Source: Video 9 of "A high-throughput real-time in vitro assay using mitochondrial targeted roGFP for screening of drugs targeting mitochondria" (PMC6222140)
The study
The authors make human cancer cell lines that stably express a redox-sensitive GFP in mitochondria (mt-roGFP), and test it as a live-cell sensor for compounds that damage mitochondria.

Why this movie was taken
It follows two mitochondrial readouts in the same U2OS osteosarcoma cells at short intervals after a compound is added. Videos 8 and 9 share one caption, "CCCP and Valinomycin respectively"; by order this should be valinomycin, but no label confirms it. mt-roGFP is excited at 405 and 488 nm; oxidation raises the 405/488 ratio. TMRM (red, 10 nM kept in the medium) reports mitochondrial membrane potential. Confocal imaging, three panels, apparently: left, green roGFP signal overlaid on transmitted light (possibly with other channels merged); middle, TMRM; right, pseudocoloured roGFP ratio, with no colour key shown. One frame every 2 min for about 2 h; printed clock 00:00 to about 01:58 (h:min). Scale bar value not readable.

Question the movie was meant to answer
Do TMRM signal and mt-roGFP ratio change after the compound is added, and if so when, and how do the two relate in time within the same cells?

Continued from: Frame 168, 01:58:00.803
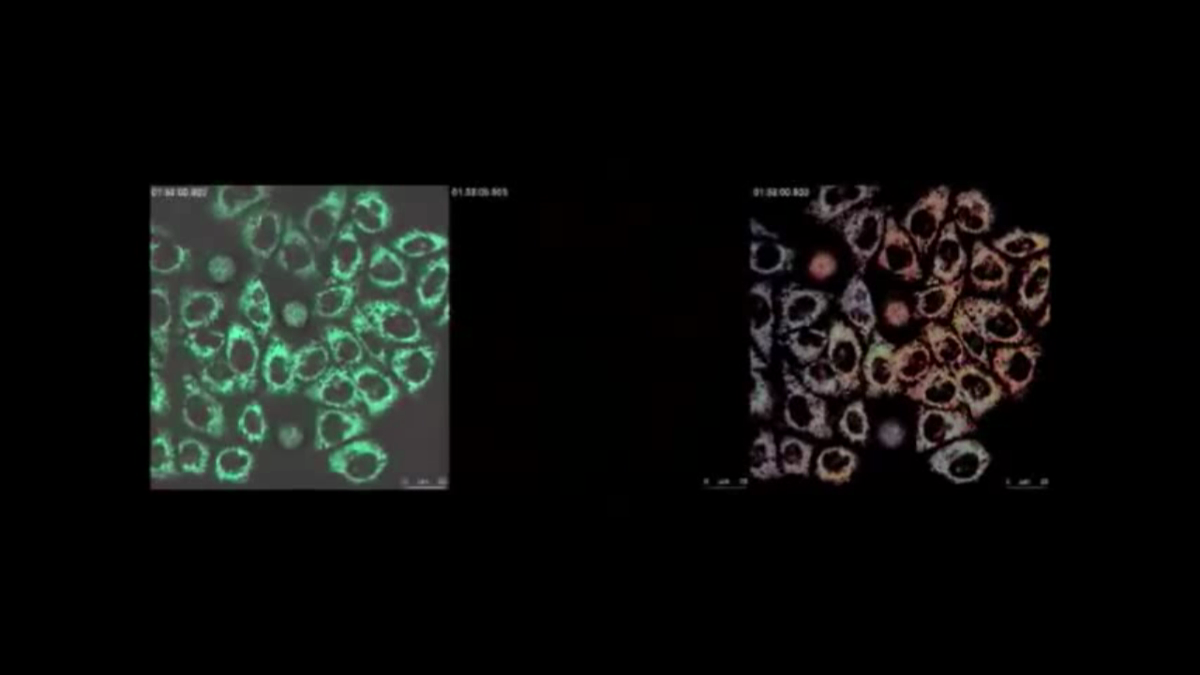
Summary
Respiring mitochondria keep a negative matrix that accumulates TMRM, while NADPH-dependent reductases keep matrix thiols, and so mt-roGFP, reduced. At 0–2 min these U2OS cells hold faint perinuclear TMRM and a fairly even sensor ratio. By 4 min the mitochondria lose much of their potential: TMRM leaves the matrix and fills nuclei, but the cells still hold about as much dye as before. By 6 min the signal has dropped to about 40% and is evenly spread, by 12 min it is almost gone, and it never visibly returns. If the compound is valinomycin, K⁺ entry probably cancelled the voltage.

Matrix redox shifts later: at most slightly at 6 min, clearly by 12, deepening through 24 and nearing a plateau around 32. This is probably oxidation as disulfide formation outpaces reduction. Cells respond at different speeds and settle at somewhat different ratios. Three round up, one by 24 min and two between 32 and 44 min (one finishing by 52 min), and none divides, respreads or visibly bursts. The other cells stay spread to 118 min, probably using glycolytic ATP, without clear mitochondrial fragmentation.

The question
Yes, both readouts change, and potential falls first. The 4 min frame shows TMRM leaving mitochondria with no ratio change. At 6 min the remaining TMRM no longer marks mitochondria, while the mt-roGFP ratio has moved at most slightly. The 12 min frame shows the ratio changed in the same cells; the 64 and 118 min frames show the lasting shift without TMRM recovery.

The movie answers the order clearly but the relationship only partly. Faint TMRM prevents matching the extent of depolarisation to the ratio in each cell. Without a colour key, oxidation is inferred, and without a compound label, its identity is not settled. Light alone is less likely, since two cell regions sampled in the authors' camptothecin movie kept a steady ratio through two hours of imaging with TMRM, but a matched untreated control is missing, and sequence does not prove cause.

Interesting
1. Neighbours that all lost TMRM oxidise at different speeds and end at somewhat different mt-roGFP ratios. The cell with a divided nuclear profile lagged strongly, then mostly caught up with the spread cell below it. They may differ in glutathione, NADPH supply or peroxide production. I am moderately confident of the differences: a gradient across the group suggests uneven illumination, but a few cells break it. In-cell calibration with DTT and peroxide, then altering glutathione or transhydrogenase, would test this.

2. Rounding does not follow the degree of oxidation: one rounding cell was among the least altered, another strongly altered. ATP shortage, K⁺ loss or stalled mitosis could explain it. I am confident of the rounding, not its cause. A DNA marker, ATP sensor, death dye and high-K⁺ medium would separate these.

3. TMRM fills nuclei before leaving, suggesting that the plasma membrane briefly retains dye after mitochondria release it. In the companion movie, probably CCCP, the total had already halved by 4 min. That would fit valinomycin holding the plasma membrane near the K⁺ potential, as in other cells [PMC4942067], although a difference in timing of addition could do the same. I am confident of the relocation, less of its cause. Faster imaging with a plasma-membrane voltage sensor, comparing both compounds at different external K⁺, would test it.

